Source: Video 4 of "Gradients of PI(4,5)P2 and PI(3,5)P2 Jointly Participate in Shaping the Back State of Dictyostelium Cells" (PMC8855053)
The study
The authors screened GFP-tagged pleckstrin homology (PH) domain proteins of unknown function in Dictyostelium discoideum for asymmetric localization. They follow one of them, Teep1, and ask where it sits in the cell, what places it there, and how it behaves when cells meet a chemoattractant.

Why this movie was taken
It is part of the basic description of Teep1. A wild-type (WT) differentiated cell expressing Teep1-GFP (green; shows where Teep1 is) was treated with 5 µM Latrunculin A (LatA), which disrupts the actin cytoskeleton, and was then stimulated globally with the chemoattractant cAMP (1 µM, added at time 0; arrow in the first frame). Single panel, fluorescence on a Zeiss 880 microscope. One image every 6 s; the printed clock (min:s) runs from 00:00 to 00:30 over 6 frames. Scale bar 5 µm.

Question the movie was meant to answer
Without an intact actin cytoskeleton, does the distribution of Teep1-GFP in the cell change after cAMP is added, and if so, how and when?

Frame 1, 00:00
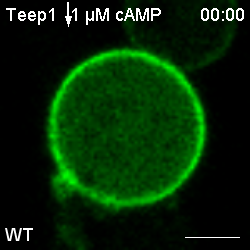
A developing Dictyostelium cell reads cAMP through G-protein-coupled receptors (mainly cAR1) spread over its whole surface. From other work, receptor activation switches on Ras and PI3K within seconds, so PIP3 rises and front proteins such as PH-Crac join the membrane, while back proteins such as PTEN leave it; the response then adapts even though cAMP remains. Latrunculin A sequesters actin monomers, removing pseudopods and cortical flow, yet this signalling still works. A uniform dose therefore asks whether Teep1 responds to membrane signals themselves rather than to cell shape or actin.

At the moment of cAMP addition, the cell is rounded and about 14 µm across, with no pseudopod, as expected once F-actin is lost. Teep1-GFP already lines essentially the whole plasma membrane, well above a diffuse cytosolic pool, so Teep1 needs neither an intact actin network nor added stimulus to bind there. Its PH domain suggests a lipid anchor, though this image cannot identify it. The one denser patch, beside a small outward bulge, is probably folded or overlapping membrane, or contact with a neighbour, rather than polarity. The two pools set the baseline: Teep1 could leave the membrane for the cytosol, gather further at it, or stay put.

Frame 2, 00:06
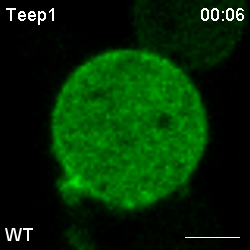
Within 6 s of cAMP, the cell releases most of its Teep1 from the plasma membrane into the cytosol. The continuous cortical rim fades to a faint, patchy edge while the interior brightens about 1.7-fold. Total signal in the optical section does not fall, so the protein has moved rather than bleached, and the unchanged cell outline argues against a focus shift. The loss occurs all around the cell, as expected when receptors everywhere are activated together, and the dim neighbour loses its rim too.

Teep1 thus behaves like the back protein PTEN, opposite to PIP3-binding front proteins such as PH-Crac. With LatA present, neither intact actin nor a shape change is needed. The speed matches receptor signalling: in LatA-treated cells studied elsewhere, a reporter of active Ras peaks at the membrane within a few seconds of cAMP (PMC4859573). Probably that signalling removes or masks Teep1's membrane binding site, perhaps a lipid, or modifies Teep1 itself; diffusion would then mix freed protein through the cell in seconds. The patch by the bulge stays relatively bright, consistent with folded membrane holding residual Teep1, although locally slower release is possible. Small dark areas in the cytosol are probably vesicles or vacuoles excluding it.

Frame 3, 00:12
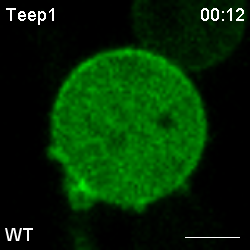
Teep1 remains largely in the cytosol, close to its maximum release, with at most a first hint of return to the plasma membrane. The interior is almost as bright as at 6 s, about 1.6 times its starting level, and around much of the cell no rim stands out. Only along the side facing the neighbour and the adjoining flanks, where a trace of rim survived at 6 s, has the edge become a little more distinct. Release was therefore complete, or nearly so, within one 6 s interval, while the released state lasts longer. If the local gain is real re-binding, it fits the adaptation known from other work: in LatA-treated cells, a reporter of active Ras peaks within seconds and then leaves the membrane more gradually (PMC4859573), which would let the Teep1 binding site reappear. The neighbour also keeps its Teep1 in the cytosol.

The cell body stays round, but small bulges now project from the flank near the bright patch and from the edge beyond it. They carry Teep1 at about cytosolic level, so they are probably passive membrane deformations of a cell with a weakened cortex, rather than actin-driven pseudopods. The bright patch persists at the fold, as expected for overlapping membrane.

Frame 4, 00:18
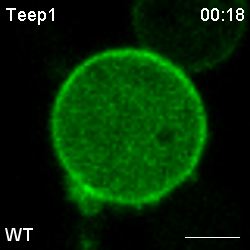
Teep1 is now clearly re-binding the plasma membrane. A continuous rim has re-formed around the whole cell, including the edge near the bulge, while the cytosol has dimmed. Opposite changes in the two pools mean protein is moving back, and the neighbour does the same: its interior dims and its edge sharpens. Recovery is about half complete, because the interior is still nearly 40% above its starting level.

cAMP was not, as far as we know, removed, so the membrane site probably returns because the downstream response adapts; receptor-driven Ras and PI3K activity would be falling, though neither is measured here. The rim returns all around, somewhat ahead on the side facing the neighbour, where an edge was already detectable at 12 s, but no Teep1-free front appears. Adaptation therefore seems to occur across the whole surface, with only modest local differences in timing. Since LatA is present, this return, like the release, does not need an intact actin network. The small flank bulge has gone, while the one at the bright patch persists, so these deformations do not track Teep1 binding.

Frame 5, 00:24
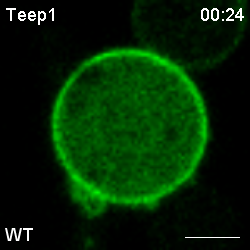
Teep1 continues to re-bind the plasma membrane. The rim is stronger and, having caught up on the flanks and the side away from the neighbour, more even around most of the cell, while the cytosol has dimmed further. One stretch of flank stays thin where dark, Teep1-poor areas lie just beneath it, probably vacuoles close to the membrane. Release took no more than 6 s, whereas recovery, already well under way at 18 s, is still incomplete: the interior remains almost 20% above its starting level. Cytosolic diffusion across a cell this size should take only seconds, so the slow step is probably restoration of binding sites as signalling adapts, or reversal of a modification on Teep1.

The bulge at the fold now shows a Teep1-lined outline around a dimmer centre, which supports a membrane-bounded bleb and suggests that its membrane binds Teep1 too. The fold itself stands out less as the rest of the rim catches up, so it does not look like a developing pole. The dimmer neighbour has also recovered: its interior is back near its starting level and a thin rim again stands out, so both cells follow much the same course.

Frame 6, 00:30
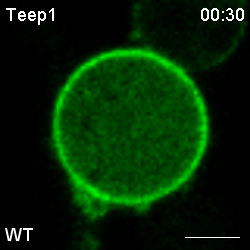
By 30 s, the cell has returned most of its Teep1 to the plasma membrane. The rim is brighter around almost the whole circumference, including the flank stretch that was thin at 24 s, and nearly matches its level before cAMP acted, while the cytosol dims to within about 10% of its starting level. Bleaching could not brighten the rim, and total signal in the optical section is back where it began, so this is continued re-binding that is close to complete. The neighbour keeps its thin rim and dim interior.

Overall, cAMP causes a fast, cell-wide, transient release of Teep1, followed by slower re-binding without any pole emerging. With LatA present, both phases must rely mainly on membrane signalling rather than intact actin or cell shape. That is back-protein-like behaviour, although this movie cannot identify the binding site or show which pathway controls it. The bulge at the fold still shows a Teep1-lined outline around a dimmer centre, as expected for a bleb whose membrane binds Teep1, and a smaller bulge persists farther along the edge; neither gathers Teep1 into a pole.

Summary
Dictyostelium detects cAMP through receptors over its whole surface. From other work, these switch on Ras and PI3K within seconds, recruit front proteins, release back proteins such as PTEN, and then adapt; in LatA-treated cells, a reporter of active Ras peaks within seconds and declines more gradually (PMC4859573). Here, a LatA-treated cell, round and without pseudopods, holds Teep1 around its plasma membrane at 0 s, about three times brighter than its cytosol. By 6 s it has released most Teep1: the rim fades while the interior brightens about 1.7-fold, with little change in cell outline. Release persists at 12 s, with only a local hint of return. A continuous rim re-forms by 18 s, first strongest on the side facing the neighbour, then more even. By 30 s the rim is nearly back to its starting level and the interior is less than 10% above its own. No pole forms. Probably, receptor signalling transiently removes or masks a membrane binding site, or modifies Teep1, and adaptation reverses this. The movie measures neither receptor signalling nor the binding site.

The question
Yes. Without an intact actin cytoskeleton, Teep1 still redistributes after cAMP: it leaves the membrane all around the cell by 6 s, stays mostly cytosolic at 12 s, is clearly returning by 18 s, and is largely back by 30 s. The movie answers clearly whether and how the distribution changes in this cell, but timing only to within 6 s: the peak could lie between frames. In the study's movie of an untreated, polarized cell (Supplementary Video 3), the same dose also releases Teep1 within 6 s, and the rim is clearly back at 18 s, but at first only along the rear and sides. LatA therefore leaves the timing much the same and removes the front-back pattern. In another LatA-treated cell (Supplementary Video 5), Teep1 keeps its rim for over 2 min before any addition, so LatA alone need not release it. One bright cell, a dim neighbour, no mock addition and no actin marker limit generality; the round shape only supports effective LatA treatment.

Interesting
First, release and return have different speeds. Return outlasts the few seconds expected for cytosolic diffusion, so recovery of binding sites may limit it. I am confident of the asymmetry, but not its cause. Faster imaging with Ras and PIP3 reporters, FRAP and PI3K inhibition could test this.

Second, the patch beside the bulge stays relatively bright at 6 s, when most of the rim has faded. Folded membrane is the likely reason, and at 24 and 30 s the bulge has the Teep1-lined outline of a bleb; locally retained binding sites are possible. Confidence is low. A membrane dye and z-stacks would separate membrane amount from Teep1 density.

Third, the much dimmer neighbour also loses its rim by 6 s and regains it, with its interior back near its starting level by 24 s. The response may therefore not depend on high Teep1 expression. Confidence is good for the loss and moderate for recovery, because the neighbour is faint and only partly in view. Measuring many cells across expression levels, or tagging endogenous Teep1, would test this.

